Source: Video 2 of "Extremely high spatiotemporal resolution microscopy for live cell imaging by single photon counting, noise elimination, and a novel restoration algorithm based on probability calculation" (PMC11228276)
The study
The authors built a spinning-disk confocal system, SCLIM2M, that counts single photons with cooled image intensifiers and high-speed cameras, then computes a reconstruction of the object. They test it on a DNA ruler, fixed HeLa cells, and living HeLa and yeast cells.

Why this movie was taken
It is the living yeast example. One budding yeast cell (Saccharomyces cerevisiae) expresses Sec7-tagRFP (magenta, marker of the trans-Golgi network, TGN) and Clc1-GFP (green, clathrin light chain). No drug or other treatment is described. Single panel: a reconstructed 3D view of the inside of the cell. The lens scans up and down through 4.5 µm without a pause (50 planes, 90 nm apart, 50 ms each way). Each volume averages 100 ms, and a new one is shown every 50 ms, so successive volumes overlap in time. The red clock runs from 0 to 12.70 s; played in real time. Grid squares are 0.58 µm; arrows mark the X and Y axes.

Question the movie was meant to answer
How do the clathrin and Sec7 signals behave over time, relative to each other, in a living cell?

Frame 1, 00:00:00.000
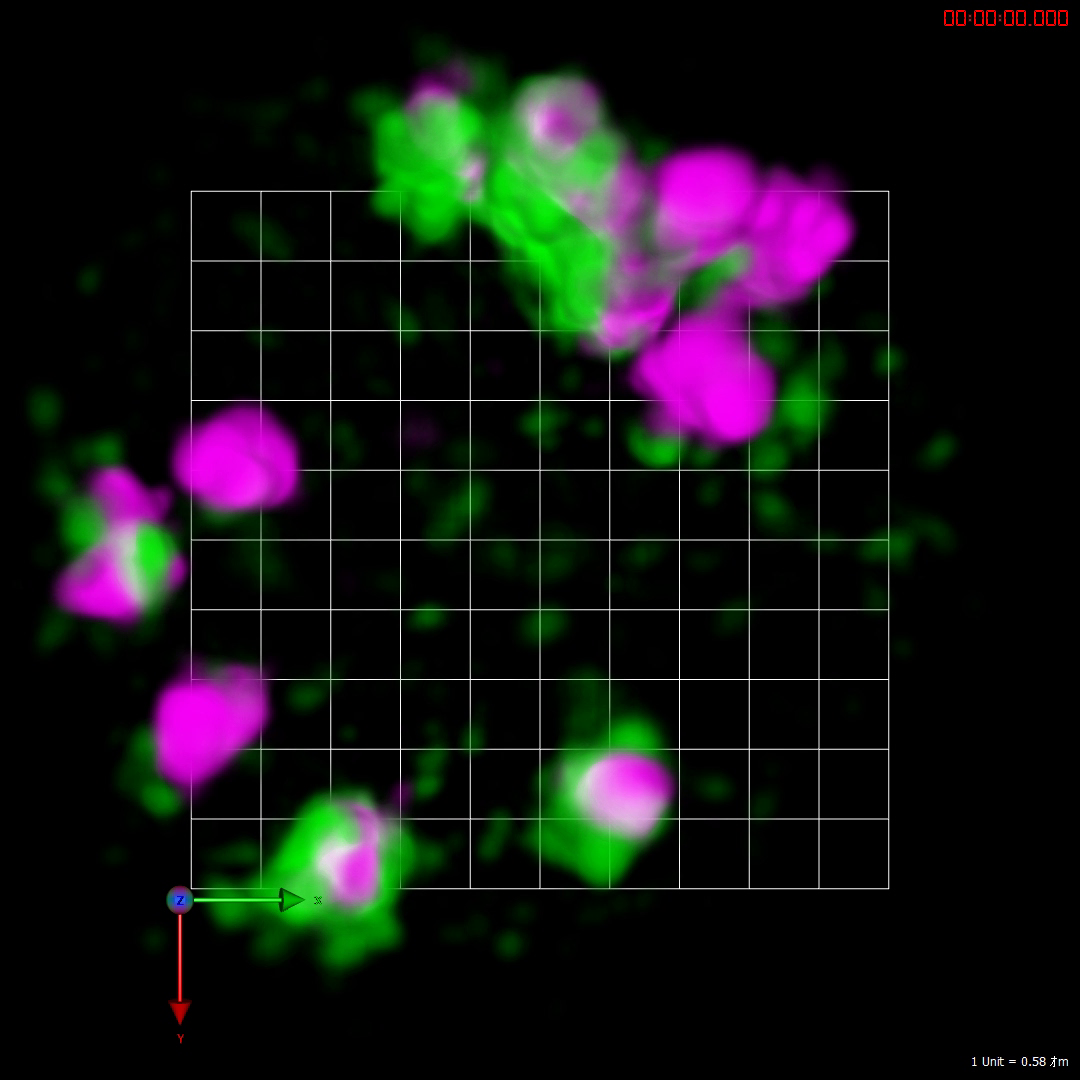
In budding yeast the Golgi is not stacked: separate cisternae lie scattered through the cytoplasm, and each matures in place. Sec7 marks the trans-Golgi network stage. It activates the GTPase Arf1, which helps recruit adaptors such as AP-1 and GGAs; these bring in clathrin, whose coats package cargo for endosomes, the vacuole or recycling. In earlier slower imaging of this same marker pair, Sec7 compartments lasted a few minutes and clathrin peaked after Sec7: it began as small dots on a Sec7 compartment, grew to cover nearly all of it, then broke into tubules and dots while Sec7 also shrank [PMC6703704]. These 12.7 s should therefore catch only part of each cisterna's life, but can show whether clathrin gathers, moves or leaves relative to Sec7.

At the start this cell holds TGN compartments, roughly 0.6–1 µm across, in different states. Several are rich in Sec7 with little clathrin, probably younger. Others carry both, but in separate zones: in two, clathrin partly wraps a Sec7 core. A crowded group includes clathrin-dominated regions beside Sec7-rich bodies, probably later stages, though one frame cannot give the order. Faint, small clathrin spots without obvious Sec7 are scattered between them; they could be carriers, endocytic sites or, for the dimmest, reconstruction noise. The large Sec7-poor interior may be nucleus or vacuole, neither of which is labelled.

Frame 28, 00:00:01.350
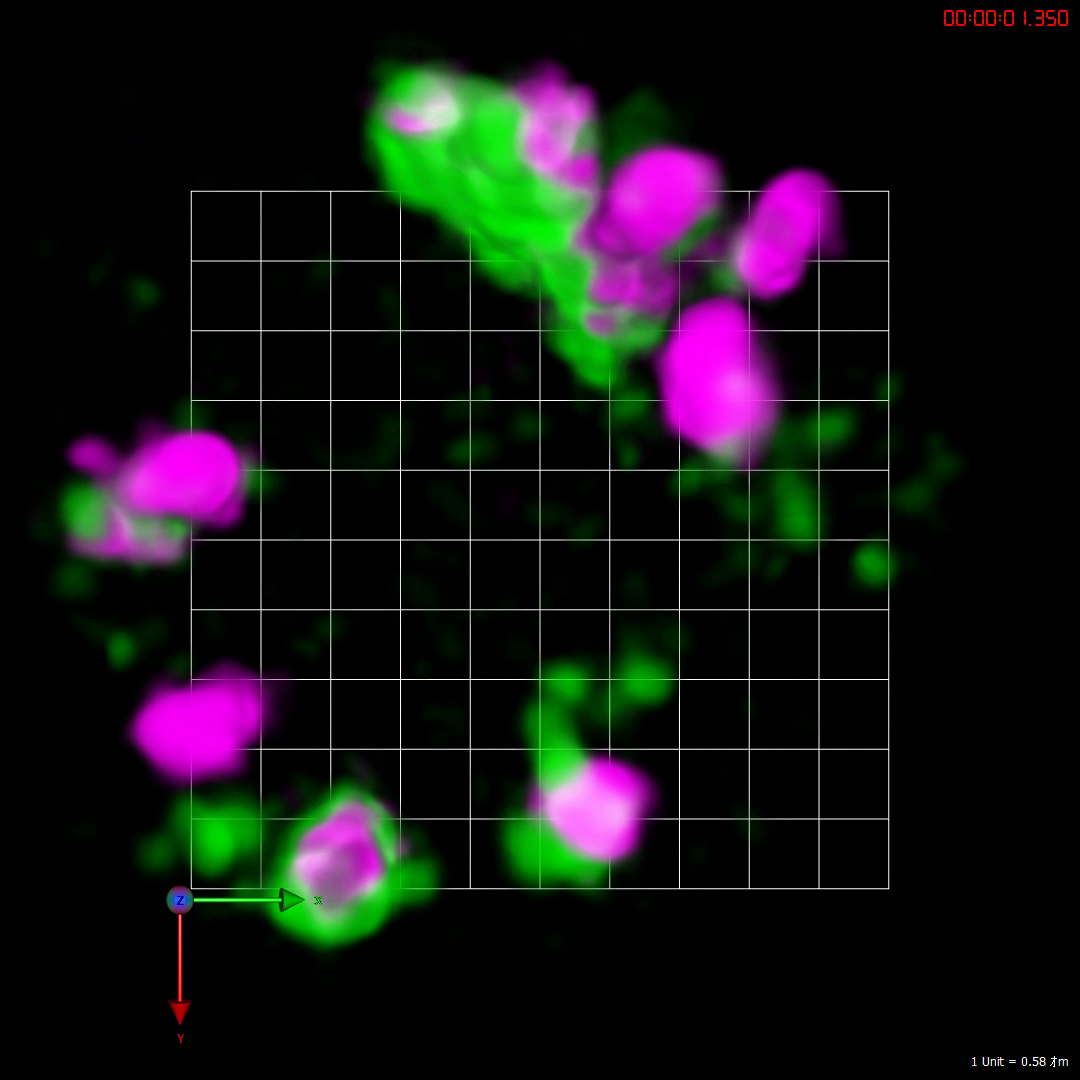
Over 1.35 s the TGN compartments jostle but keep their molecular identities, as expected if maturation takes tens of seconds. The Sec7-rich bodies still carry little clathrin, and the two clathrin-wrapped cisternae keep their Sec7 cores, so neither clathrin recruitment nor Sec7 release is evident yet. Their outlines, however, change from moment to moment; with so few photons per volume, much of that is probably reconstruction noise.

Position changes more convincingly. One Sec7-rich body shifts about 0.4 µm, mostly in the last half second, and now overlaps its mixed neighbour. In the crowded group, two clathrin-rich regions that began with a gap between them closed up early and have stayed together. Both could be contact or overlap at different depths; fusion cannot be concluded.

One wrapped cisterna now has a clathrin extension with two spots near its end, and a clathrin patch lies beside the other. These may be forming or passing carriers, but a faint version of the extension was present at the start, so budding is unproven.

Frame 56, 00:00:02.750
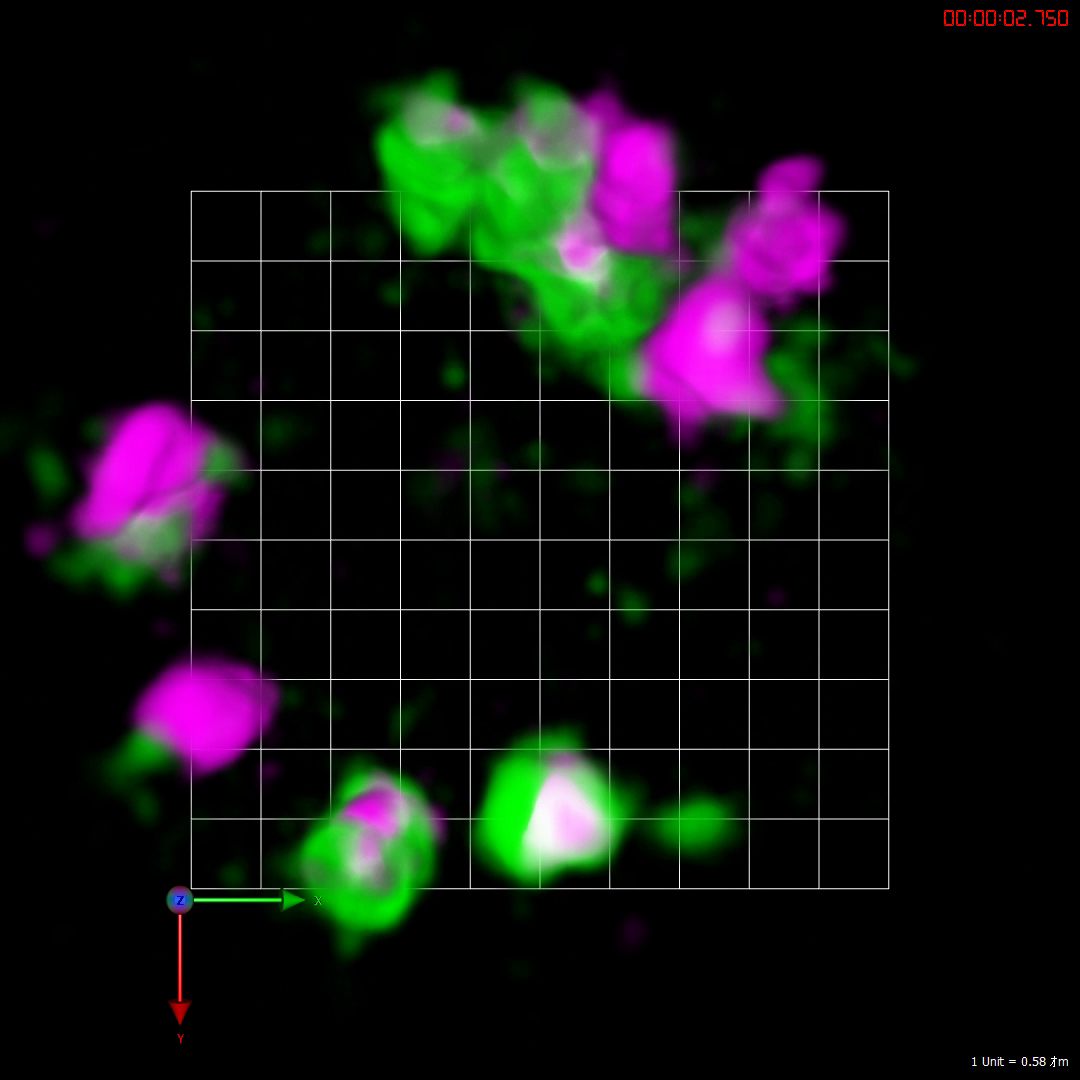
Clathrin is rearranging around the TGN faster than the cisternae themselves change state. On the brighter wrapped cisterna, the extension is gone within 0.25 s. Clathrin patches then appear briefly in the cytoplasm nearby and fade, but none can be traced back to it. Later comes a more budding-like sequence on another side: the coat bulges from 2.45 s, a clathrin knob sits on a narrow neck at 2.60 s, two spots lie just outside the coat by 2.65 s, and at 2.75 s one spot lies about 0.6 µm beyond its edge. This order suits a carrier leaving, but the bulge and spots change shape between overlapping volumes, so a passing clathrin structure remains possible. The patch beside the other wrapped cisterna has also gone.

In the crowded group, a gap has reopened between the two clathrin-rich regions, which favours contact over fusion. A Sec7 patch there has looked weaker for roughly the last half second; Sec7 may be starting to leave, or clathrin may be covering it in this view.

The Sec7-rich bodies jostle by a few tenths of a micrometre without lasting clathrin gain.

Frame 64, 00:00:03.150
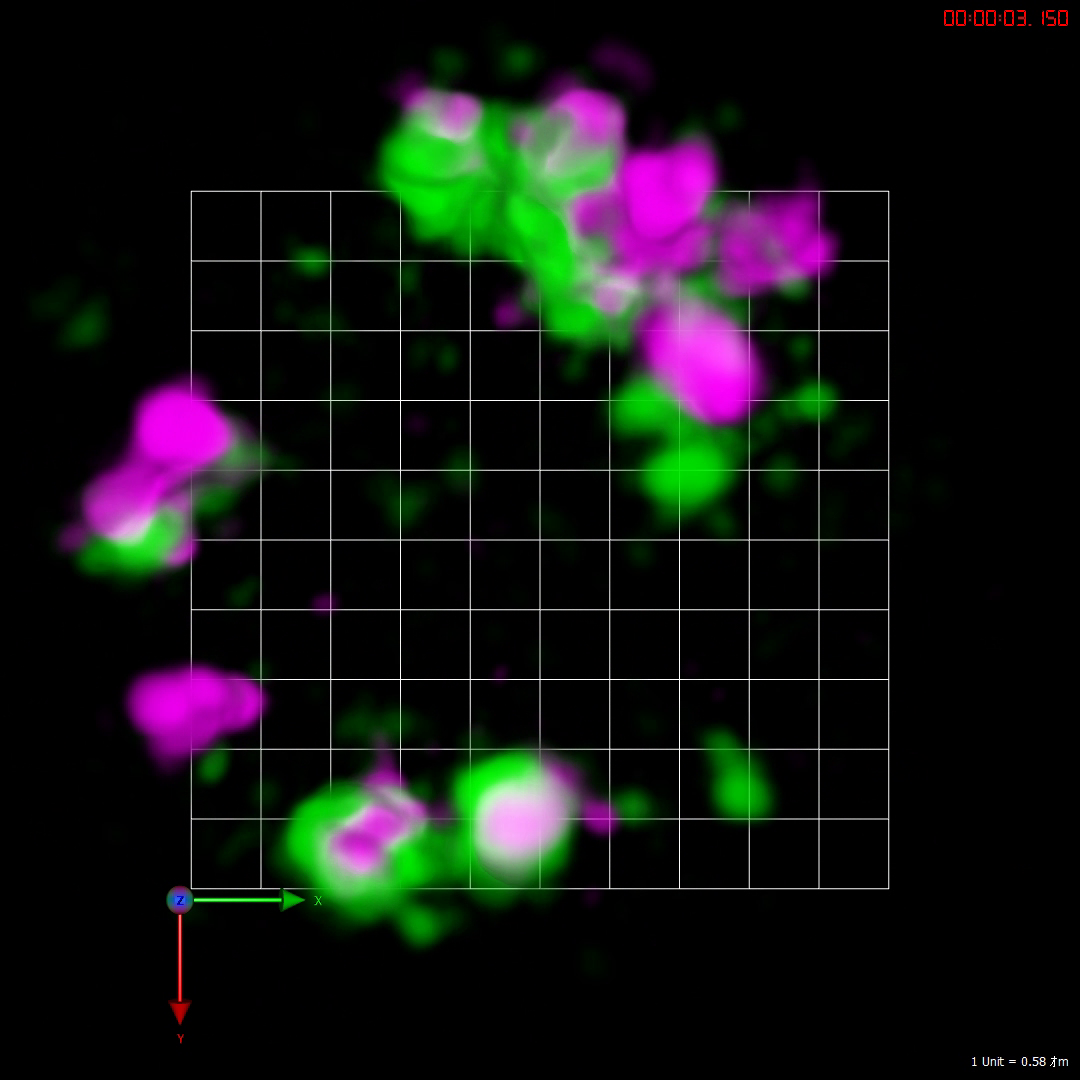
Clathrin makes brief contacts with a Sec7-rich TGN body without building a lasting coat. On the body at the inner end of the crowded group, a clathrin patch overlaps the Sec7 edge from 2.80 to 2.90 s and is almost gone by 2.95 s. Two clathrin spots then stand out in the cytoplasm beside it; the nearer stays about 0.9 µm from the body's centre and brightens. The patch would have had to cover about 1 µm in 50 ms to become that spot, too fast for known vesicle transport, so this is probably a separate clathrin structure nearby.

The clathrin beside the brighter wrapped cisterna stays 1–1.3 µm from its centre until 2.85 s, then appears as pieces near 1 and 2.3 µm at 2.90 s, and only the farther signal, about 2 µm away, is clear afterwards. A carrier could have left, but the jump is too large to prove that these are one structure. That cisterna keeps its Sec7 core, while its coat now touches its neighbour's.

Sec7 patches in the crowded group are bright again, so their earlier dimming was probably masking or noise rather than Sec7 release. The left-hand pair, which had merged in view since about 1.3 s, again shows two lobes, with clathrin mainly on the lower one, so its bodies probably overlapped without fusing.

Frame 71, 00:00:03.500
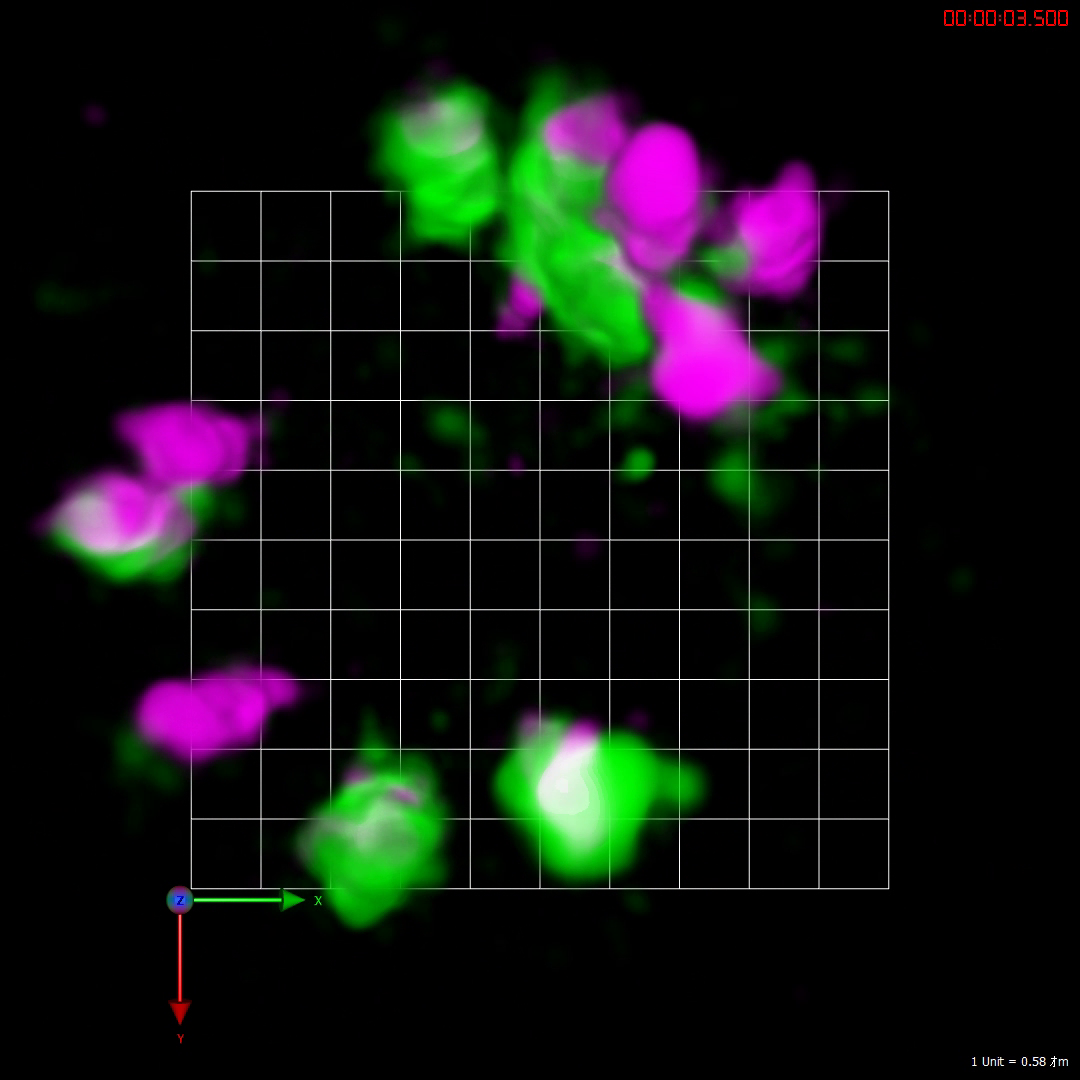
A free clathrin structure meets the brighter wrapped TGN cisterna. At 3.15 s a clathrin spot lies about 1.8 µm from the cisterna's centre. From 3.25 s it comes closer while the cisterna shifts toward it. At 3.40 s a narrow gap still separates them, and by 3.45 s the spot's place is taken by a clathrin knob joined to the coat, still there at 3.50 s. This order is the reverse of budding. It suits a clathrin-bearing carrier or small endosome touching the TGN, but tethering, fusion or chance overlap in depth cannot be told apart.

The same cisterna loses contact with its wrapped neighbour by 3.40 s, so that contact was transient. The neighbour's Sec7 core fades only in the last 50 ms, too abruptly to count as Sec7 release; masking by clathrin or noise is likelier.

The gap in the crowded group has reopened, again favouring contact over fusion. The isolated Sec7-rich body splits into two lobes at 3.30 s but is continuous again by 3.40 s, giving no support for division.

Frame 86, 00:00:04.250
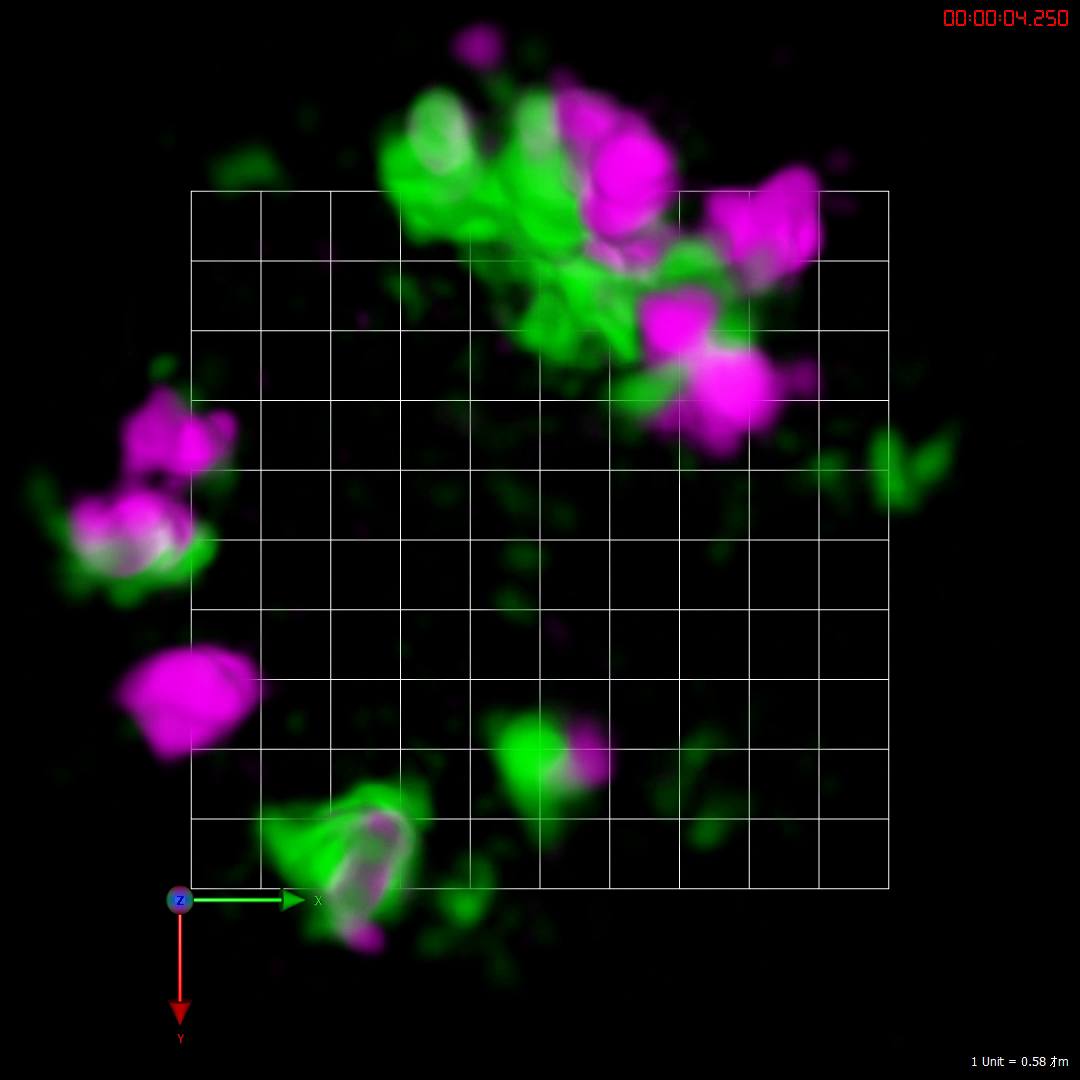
The brighter wrapped TGN cisterna keeps both proteins but rearranges them. Its clathrin knob is gone by 3.60 s, so the contact left no lasting visible attachment, although a merged carrier would also vanish as a separate knob. From about 3.70 s the Sec7 core repeatedly shifts to one flank of the coat, and by 4.25 s Sec7 and clathrin sit mostly side by side. Separate membrane zones, or a cisterna turning in the cytoplasm, could explain this. Both signals also shrink sharply between 4.10 and 4.25 s, after the cisterna has moved about 0.3 µm. Because they fall together and so fast, movement in depth or photon noise is likelier than Sec7 release followed by uncoating.

Clathrin patches appear beside the dimmer wrapped cisterna from 3.90 s, and by 4.25 s its coat reaches out on that side; this may be another contact rather than budding. On the inner-end body of the crowded group, a small clathrin patch sits against the corner facing the cell interior from 3.70 s in most volumes, so a clathrin structure may be docked there.

The gap in the crowded group closes by about 3.85 s and stays closed, probably renewed contact. The isolated Sec7-rich body becomes compact again, still without a clathrin coat.

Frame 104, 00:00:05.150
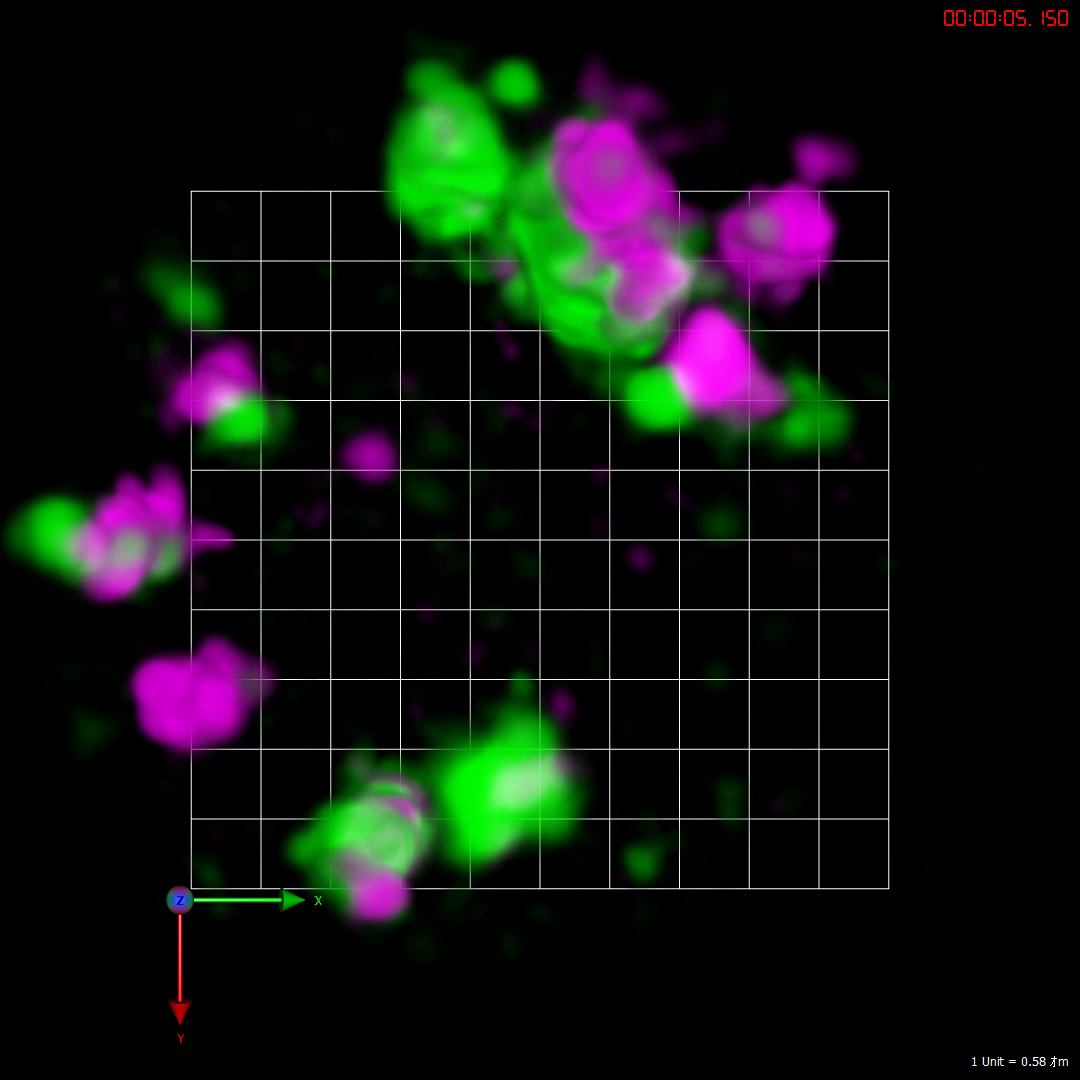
Clathrin gathers at the inner-end TGN body of the crowded group. The patch at its corner remains in most volumes to 5.15 s, and from about 4.5 s clathrin overlaps roughly 20–30% of its visible Sec7 area, against about 10% from 3.25 to 4.25 s, with bright overlap at 4.80 and 4.95 s. Early coat recruitment would look like this, as would a docked clathrin structure.

On the upper body of the left-hand pair, a faint patch at 4.85 s is almost gone by 5.00 s, then a bright one overlaps the Sec7 edge at 5.15 s; it must persist to count as maturation. That body has also moved about 0.5 µm away from its partner, so their apposition was reversible. On the partner, clathrin shifts from one flank to the outer side, probably through rotation or a new clathrin structure arriving.

The brighter wrapped cisterna regains strong Sec7–clathrin overlap by 4.40 s, loses most visible Sec7 at 4.70 s, then recovers it. Clathrin stays reduced until about 4.9 s, longer than one noisy volume, so movement in depth is a likely cause. Its coat later enlarges toward its wrapped neighbour.

In the crowded group, the clathrin-rich regions part, touch and nearly part again. The isolated Sec7-rich body still lacks a coat.

